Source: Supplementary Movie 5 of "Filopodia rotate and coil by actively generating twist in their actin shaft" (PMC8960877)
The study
The authors film filopodia, the thin actin-rich protrusions on the cell surface, in several cell types ranging from embryonic stem cells to differentiated and cancer cells. They follow filopodial shape and position by confocal microscopy, use optical tweezers to pull membrane tethers and measure forces, and model actin and myosin confined in a narrow channel.

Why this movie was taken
It extends the observations to a cell type representing very early development. It shows a living HV.5.1 mouse embryonic stem cell grown in 2i medium, which keeps the cells in a naive pluripotent state. The cell expresses EGFP Lifeact-7, a marker of filamentous actin, shown in cyan. The caption mentions no drug, gene silencing, bead or pulled tether. There is a single panel of 43 frames. Frame interval, total time and scale are not stated, and no clock or scale bar is seen in the first and last frames.

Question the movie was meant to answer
What do the filopodia of a naive pluripotent stem cell do over time, and do their position, shape or length change?

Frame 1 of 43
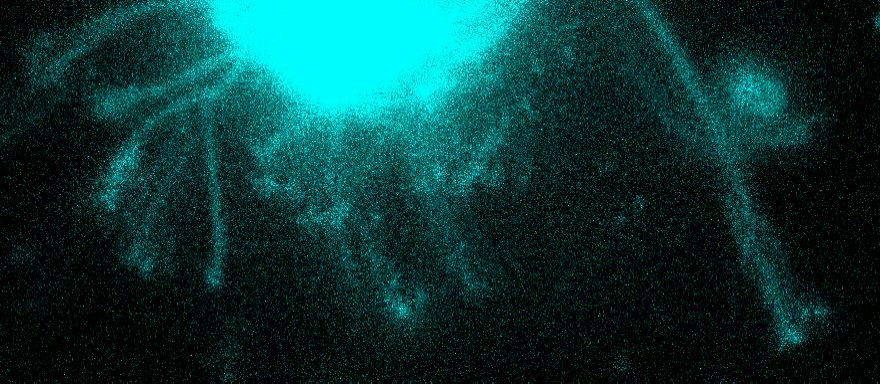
This naive mouse embryonic stem cell already carries a crown of filopodia, so its actin machinery is building protrusions at the pluripotent stage. Lifeact reports filamentous actin along their shafts; the cell body is saturated, hiding how their roots join the cortex.

In filopodia generally, parallel actin filaments are bundled by proteins such as fascin. Formins and Ena/VASP extend the filaments at the tip, while retrograde flow draws the bundle back into the cortex, where myosin pulls. The balance sets length. The membrane tube squeezes the bundle, and motors working on helical filaments can, in principle, twist it, so a filopodium might bend, buckle, coil or sweep around its base. The movie can test this in an undisturbed cell.

Here, several filopodia fan out from one flank, some gently curved and one nearly straight with a brighter end. On the opposite flank, a much longer process holds actin all the way to a splayed, possibly branched or attached tip; a rounded actin-containing body lies beside its middle, perhaps a bleb or a protrusion seen end-on. Filopodia between them look diffuse, probably because they lie out of focus or move during the scan. Curvature alone cannot yet distinguish active bending from a resting shape.

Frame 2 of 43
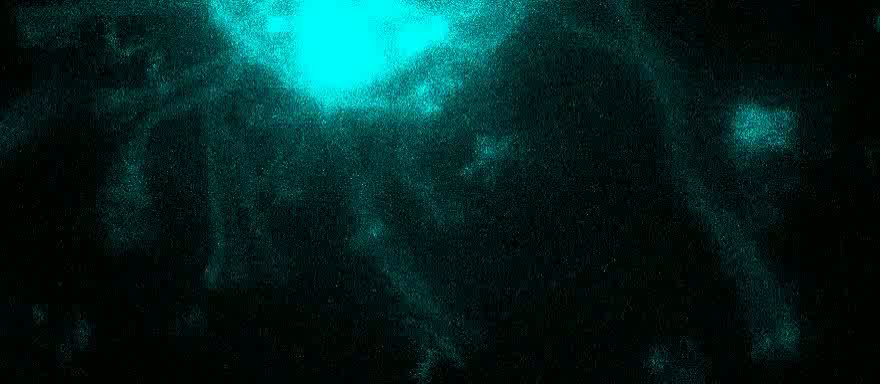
The stem cell's filopodia are already changing shape and position, but not in unison. The long process bows toward the cell along its middle while its end stays almost where it was, so the shaft bends instead of pivoting as a rigid rod. A tip held by adhesion, with the root moving or the bundle under compression or twist, could produce this; thermal bending or a tilt through the focal plane could contribute.

Beneath the cell, a filopodium now shows farther out than before. It may have swung into focus or extended, and one interval cannot separate these. The nearly straight filopodium on the other flank barely moves, which argues against whole-cell drift and for forces acting on individual protrusions.

The rounded body stays near its place as the shaft moves away, so it is probably not part of that shaft. Lifeact signal falls everywhere, so the dimming cannot be read as local actin disassembly.

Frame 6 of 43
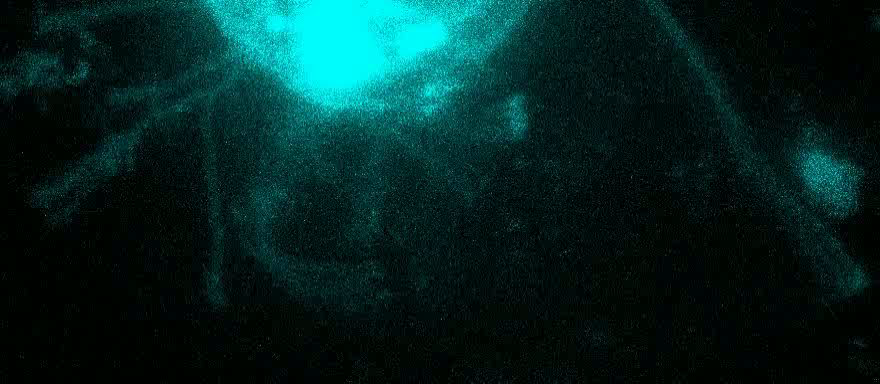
The stem cell's filopodia are now bending and sweeping on a large scale, each on its own course. Beneath the cell, the filopodium that pointed almost straight outward curls into a wide hook within two frames and stays hooked, so the bend outlasts frame-to-frame flicker. Bundle twisting, or buckling as actin is pulled rootward, could probably produce this; a helical filopodium would look like an open loop in one optical plane. Passive bending or fluid drag remains possible.

The long process bows outward, then straightens, while its tip travels away from its earlier position. The tip is therefore not firmly anchored, which weakens my earlier adhesion explanation. On the other flank, a sharply bent filopodium swings outward and straightens.

The nearly straight filopodium keeps its direction and reaches slightly farther, by growth or by tilting into focus. The rounded body also wanders, but out of step with the long shaft; it may be another protrusion's end. Short-lived actin patches suggest filopodia crossing the focal plane.

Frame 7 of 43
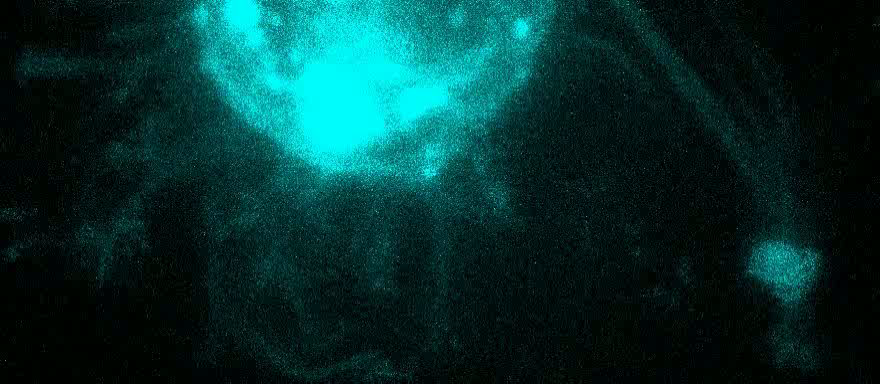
The whole stem cell is displaced over this interval, carrying its filopodia along. The bright actin-rich masses in the cell body keep their spacing, and the hooked filopodium beneath the cell travels about as far in the same direction. So abrupt and coherent a step is more likely cell or stage drift, or recentring, than actin-driven crawling, so filopodial motion must be judged relative to the cell.

With that shift allowed for, the long process still changes shape. Its distal part bends inward while its proximal part shifts slightly outward, so the curve cannot come from translation alone. A twisting or compressed bundle could probably do this, as could drag from the displacement. The rounded body now lines up with the outer shaft; this weakens my earlier view that they are separate, though they may only overlap.

The hook persists but is fainter, as is the nearly straight filopodium, probably from a change in focus, so retraction cannot be inferred.

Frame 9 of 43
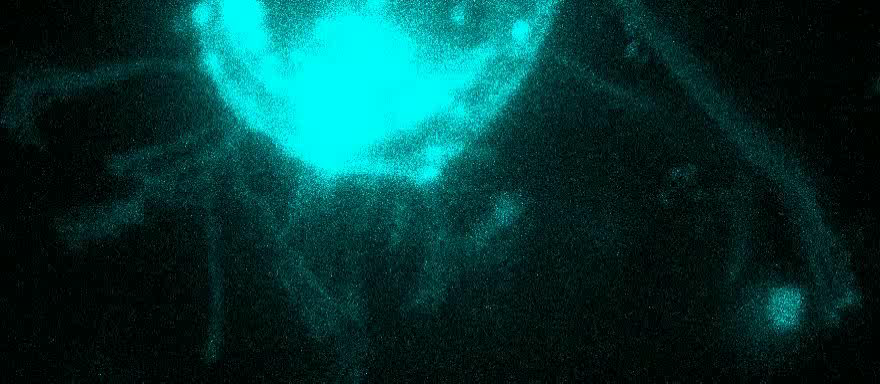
The stem cell's filopodia keep sweeping and bending while its body stays in place, so drift cannot explain this motion. Beneath the cell, the broad hook is gone within one frame and straighter, radial filopodia show instead; the hook may have uncoiled or rotated out of the focal plane. On the flank opposite the long process, a sharply bent filopodium is replaced by a segment pointing outward, probably the same one swinging about its base. The uppermost filopodium on that flank, farther from the slender one, now shows a bent end.

The slender, nearly straight filopodium followed since the start holds almost the same line over both frames, so a shared fluid flow is unlikely to drive everything. Independent turning or twisting of each actin bundle at its root fits better, though thermal motion remains possible. Lifeact signal rises across the cell body and its surroundings in frame 9, so this brightening does not report local actin assembly.

The long process swings outward while the rounded body blurs, then sharpens, away from it. Their alignment in frame 7 was therefore probably overlap. A faint curved filament leading toward the body may be its own stalk.

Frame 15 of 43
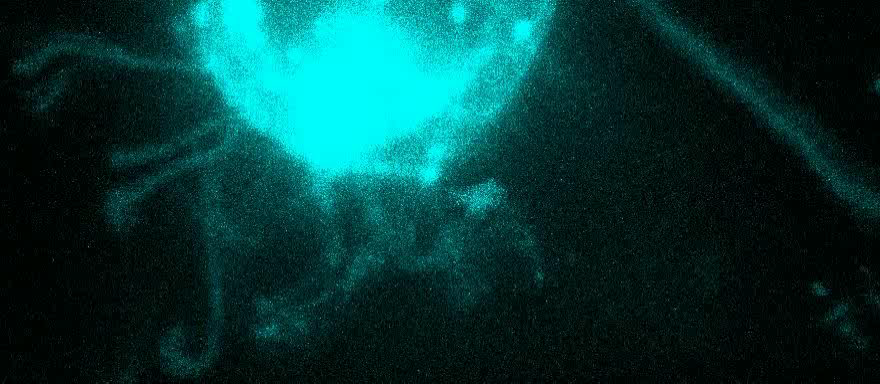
The stem cell's filopodia now show bending that starts at the tip. The slender filopodium that stayed straight earlier keeps its root and proximal shaft in place, but its end tips sideways around frame 13 and by frame 15 has rolled into a hook. A stage shift or common flow would not bend just this end while the cell body stays still. Twist building up in the actin bundle could probably curl a free tip this way; uneven tip growth or a helix rotating into the plane are alternatives. Its visible contour is longer, through growth or hidden length coming into focus.

On the left flank, the uppermost filopodium sweeps upward, then returns to an arch with its end turned down, while a short neighbour barely moves. Each bundle is probably driven separately.

The long process straightens and swings outward, its end leaving the field and briefly returning, so disappearance is not retraction. The rounded body becomes two-lobed, blurs, elongates and fades; my "bleb" idea is weaker than a folded protrusion end turning through focus, or a loose fragment.

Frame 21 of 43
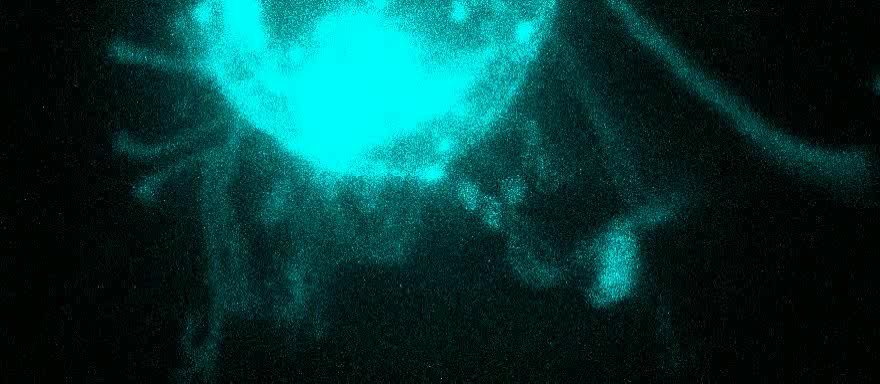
The stem cell's filopodia now show localized kinking as well as smooth curling. From frame 18, a filopodium rooted on the flank facing the long process runs outward and turns back at a sharp elbow, its outer segment, or foot, pointing toward the rounded actin-containing body. The two are probably separate: the elbow moves outward at frame 20 while the body moves inward, leaving a gap, and both reverse at frame 21. A fainter strand from the cell edge also reaches toward the body in frames 18 and 21, a better candidate for its tether. The elbow stays near 70° in frames 18 to 20 while the shaft moves, so the bundle probably buckled under compression or twist, or has a weak point. In neuronal growth cones, a kink of about 90° has been found with cofilin-decorated actin near its apex (PMC9068697); cofilin is not imaged here.

The slender filopodium's hook closes into a loop, reopens, then closes again by frame 20. In frame 21 a second strand runs beside the shaft, probably a neighbour, because a hook still shows at the slender filopodium's own tip. Such reversals do not fit steady, one-way tip growth.

The long process swings inward and bows, and the uppermost filopodium on the opposite flank flips upward and back, yet two short neighbours barely move. The cell body is still, so stage drift is excluded.

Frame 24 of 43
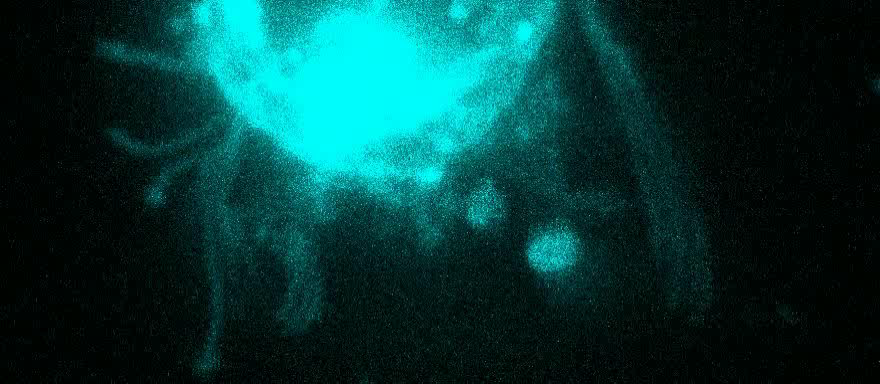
The stem cell's longest process now makes its largest sweep yet, swinging inward toward the cell, and its distal part leads. By frame 22 the end has turned sharply down while the visible proximal shaft keeps nearly its old direction; the whole shaft follows in frames 23 and 24. If its root, which lies beyond the field, were alone swinging it, drag would make the end trail, so a bent actin bundle turning about its own axis fits better. A local current is an alternative, because the kinked neighbour's shaft also swings inward. Filopodia on the opposite flank stay close to their positions, arguing against stage drift or uniform flow. The doubled end in frame 22 may reflect movement during the scan.

The kinked filopodium's foot appears to change sides. It points back toward the cell and the lobed body in frame 22, but outward toward the long process, though blurred, in frames 23 and 24. A bent bundle turning about its own shaft would do this; a foot flopping over at a flexible elbow could look similar. A thin curved strand from the cell edge reaches the lobed body in frame 22, probably tethering it, and the body goes from two-lobed to compact.

The slender filopodium's loop opens by frame 22 and its shaft is nearly straight by frame 24, so this deformation is reversible.

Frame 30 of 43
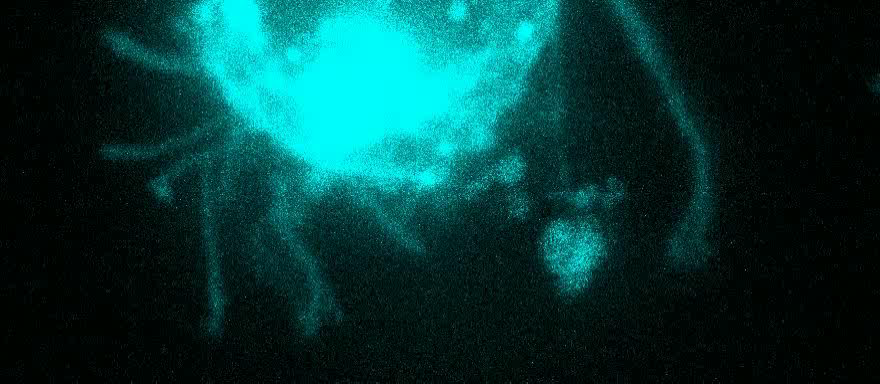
The stem cell's long process now shows that its outer part can reverse its bend while the proximal shaft holds nearly the same course. Its end flicks outward in frames 27 and 28, splayed at the tip, then turns back inward by frames 29 and 30. A rigid bundle pivoting at its root would not do this; a curved or helical actin bundle rotating about its axis probably would, though thermal bending or a local current remains possible.

The kinked filopodium's foot changes apparent length from frame to frame: a small knob on the shaft's end in frames 26 and 28, but a sideways segment in frames 27 and 30. The knob is probably the foot seen nearly end-on, so the bend has not gone but is turning through the focal plane. Rotation about the shaft would produce this, although one plane cannot show its handedness. Filopodia of neuronal growth cones do rotate about their long axis, probably driven by myosin V at the base (PMC5736583). The lobed body lies close by, lengthens, becomes two-lobed, then broadens, with no resolved join to the foot.

The slender filopodium has a sideways foot in frames 25 and 26, then straightens, its visible reach falling by about a fifth between frames 24 and 27 before holding steady. Its end stays distinct, so partial retraction is likely, though tilt could contribute. Beneath the cell, one strand becomes a fan, then a fork: several filopodia separating, or one moving during the scan. The opposite flank changes more gradually.

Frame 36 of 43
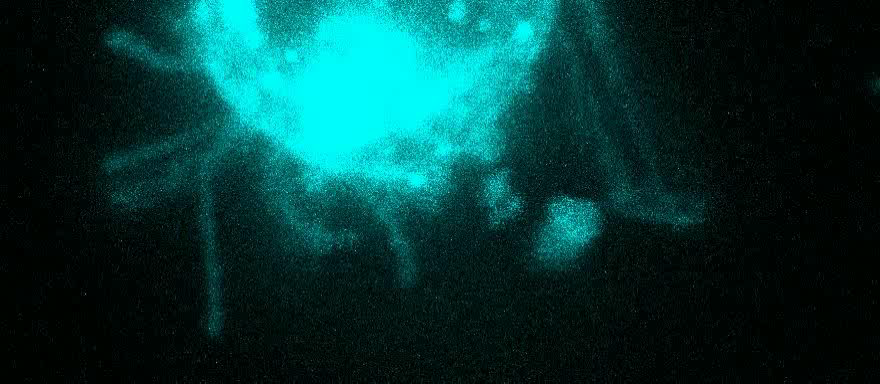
The stem cell's kinked filopodium now keeps its bend while its shaft changes direction, but the elbow can also close, so it has some give like a hinge. In frames 31 and 32 its outer segment points at nearly a right angle toward the long process. The shaft then swings outward, its end curls and folds back beside the shaft by frames 34 and 35, and a sideways foot shows again in frame 36, although overlap with the long process makes its owner uncertain. Buckling under twist or compression probably fits best; contact between the two protrusions could contribute.

The filopodium's free end lies well away from the lobed body, which separates into two or three lobes and regroups on its own course. This further weakens any link between them; the body may be another coiled protrusion or a beaded fragment.

Beneath the cell, another filopodium bunches, hooks, straightens, then curls again, so its apparent shortening is not simple retraction. The slender filopodium stays straight with its tip almost fixed while the others bend, which argues against stage drift. Its tip may now be attached, so its stillness says little about local currents.

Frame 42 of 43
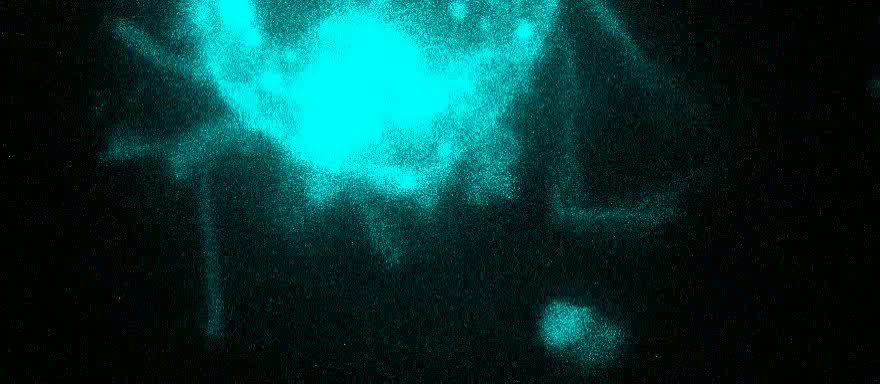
The stem cell's kinked filopodium now holds a bend of about 80 to 90° through frames 37 to 42 while its shaft swings inward, outward and inward again. As the shaft swings out, the foot tilts the same way, so the elbow moves nearly as one stiff piece here. The long process has swung away, so the foot clearly belongs to the kinked filopodium, and contact between the two is not needed to maintain the bend. Its actin bundle has probably buckled at a weak point, with twist or compression holding the elbow. Doubled edges in frame 38 fit movement during the scan.

The long process turns its end smoothly outward by frame 39, then its distal part fades, probably leaving focus rather than retracting.

The large lobed body swings outward until frame 39, then back, ending farther from the cell's edge with no visible stalk. A swing on an unseen tether or carriage by fluid could both do this. A smaller body that has hovered beside the cell edge merges with its outline. The slender filopodium remains straight, and its tip holds place to within a few per cent of the shaft length, probably because it is attached or its bundle has stiffened.

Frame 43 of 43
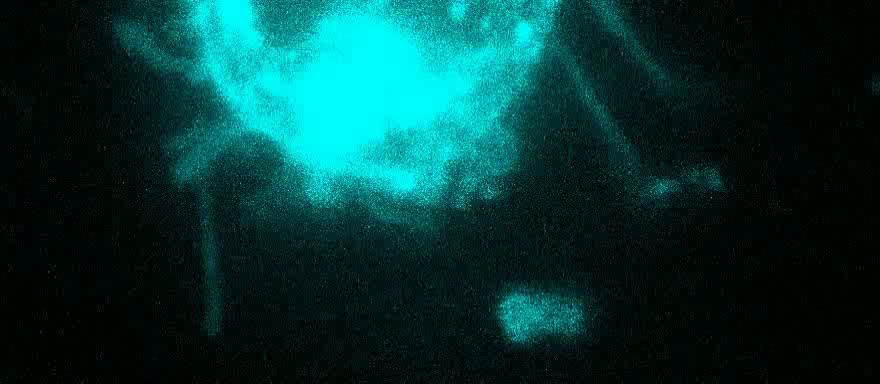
The stem cell's kinked filopodium ends the movie with another fast outward swing about its root, its shaft turning by almost 40° and its elbow appearing to open from about a right angle to about 110°. The foot still points outward but looks about a third shorter and patchier, probably because it tilts out of the focal plane. That tilt alone could widen the apparent angle, so a fixed bend rotating about the shaft fits as well as an elbow that flexes.

Other protrusions change in the same interval. On the opposite flank, the outward-pointing filopodium is reduced to a short stub, and the one beneath the cell no longer shows; folding or loss of focus is as likely as retraction. The lobed body moves the opposite way to the kinked shaft, while the slender filopodium and cell body stay put, so neither stage drift nor a uniform current explains the swing.

Across the movie, this naive pluripotent cell's filopodia sweep, curl, kink and straighten individually. Twist generated in the actin bundle is a plausible cause, but myosin and torque were not observed, and growth or retraction remains hard to separate from focus changes.

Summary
This naive embryonic stem cell holds many filopodia, each a membrane tube around Lifeact-labelled actin. In filopodia generally, tip polymerisation, retrograde flow and motor forces set length and shape; none of these was measured here. The whole field steps once, at frames 6–7, probably by drift or recentring; otherwise the cell body stays nearly still while individual filopodia move. Signal steps at frames 2 and 9 affect the cell body as well, so they do not report local actin change. A filopodium beneath the cell forms a wide hook by frame 4 that is gone by frame 8. The slender filopodium curls from its tip by frame 15, loops and reopens through frames 15–22, shows a sideways foot in 25–26, then stays straight with its tip almost fixed from 27 to 43. The long process bows and sweeps repeatedly, swinging inward in frames 22–24 and reversing its outer bend in 27–30. Another filopodium shows an elbow from frame 18. Its foot points toward the cell through frame 22, outward in 23–24, shrinks to a knob in 26 and 28, and points outward through most of 29–43 while the shaft swings. Twist in the actin bundle could explain much of this; thermal bending, local flow and buckling under compression remain possible.

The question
The movie answers the question partly. Position and shape clearly change: filopodia sweep (22–24, 42–43), curl and uncurl (15–24) and kink (18–43). Filopodia that hardly move while others swing exclude stage drift and uniform flow as the whole explanation after frame 7. The elbowed filopodium gives the best hint of rotation about a shaft, because its foot changes sides and at times appears end-on. Handedness, depth and full turns are not visible, so rotation remains an inference. Length is less certain. The slender filopodium's visible contour grows by frame 15 and its reach falls by about a fifth between frames 24 and 27; retraction is likely there, but coiling and tilt through one optical plane can look alike. One cell, without a stated interval or scale, gives no rates and cannot represent all naive cells.

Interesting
First, one filopodium keeps an elbow of roughly 70–90° in most frames where it is clear, although its end folds back in 34–35. It could be a weak point, with few crosslinkers or a broken bundle. In neuronal growth cones, filopodia bend where fascin-linked actin gives way to cofilin-decorated actin, and a kink of about 90° was found with such filaments near its apex (PMC9068697). I am fairly sure of the bend, unsure of the cause. Fast volumetric imaging with labelled fascin and cofilin would test it and show whether the foot truly circles the shaft, as filopodia of growth cones rotate (PMC5736583).

Second, the slender filopodium coils, shortens and then stays straight with a nearly fixed tip while neighbours keep moving. Its tip may have attached, its bundle may have stiffened, or its twisting may have stopped. I am confident of the change and lean toward attachment. Imaging tip adhesion markers and actin flow, with myosin or formin inhibition, could separate these.

Third, a lobed, actin-containing body changes shape and swings to and fro near the cell. A thin strand from the cell edge reaches toward it in frames 18, 21 and 22, but no stalk shows late in the movie. It could be a coiled or beaded protrusion end on a tether, or a shed fragment. I lean weakly toward a tethered structure. A membrane dye with z-stacks would reveal any tether, and photobleaching the body would test exchange with the cell.

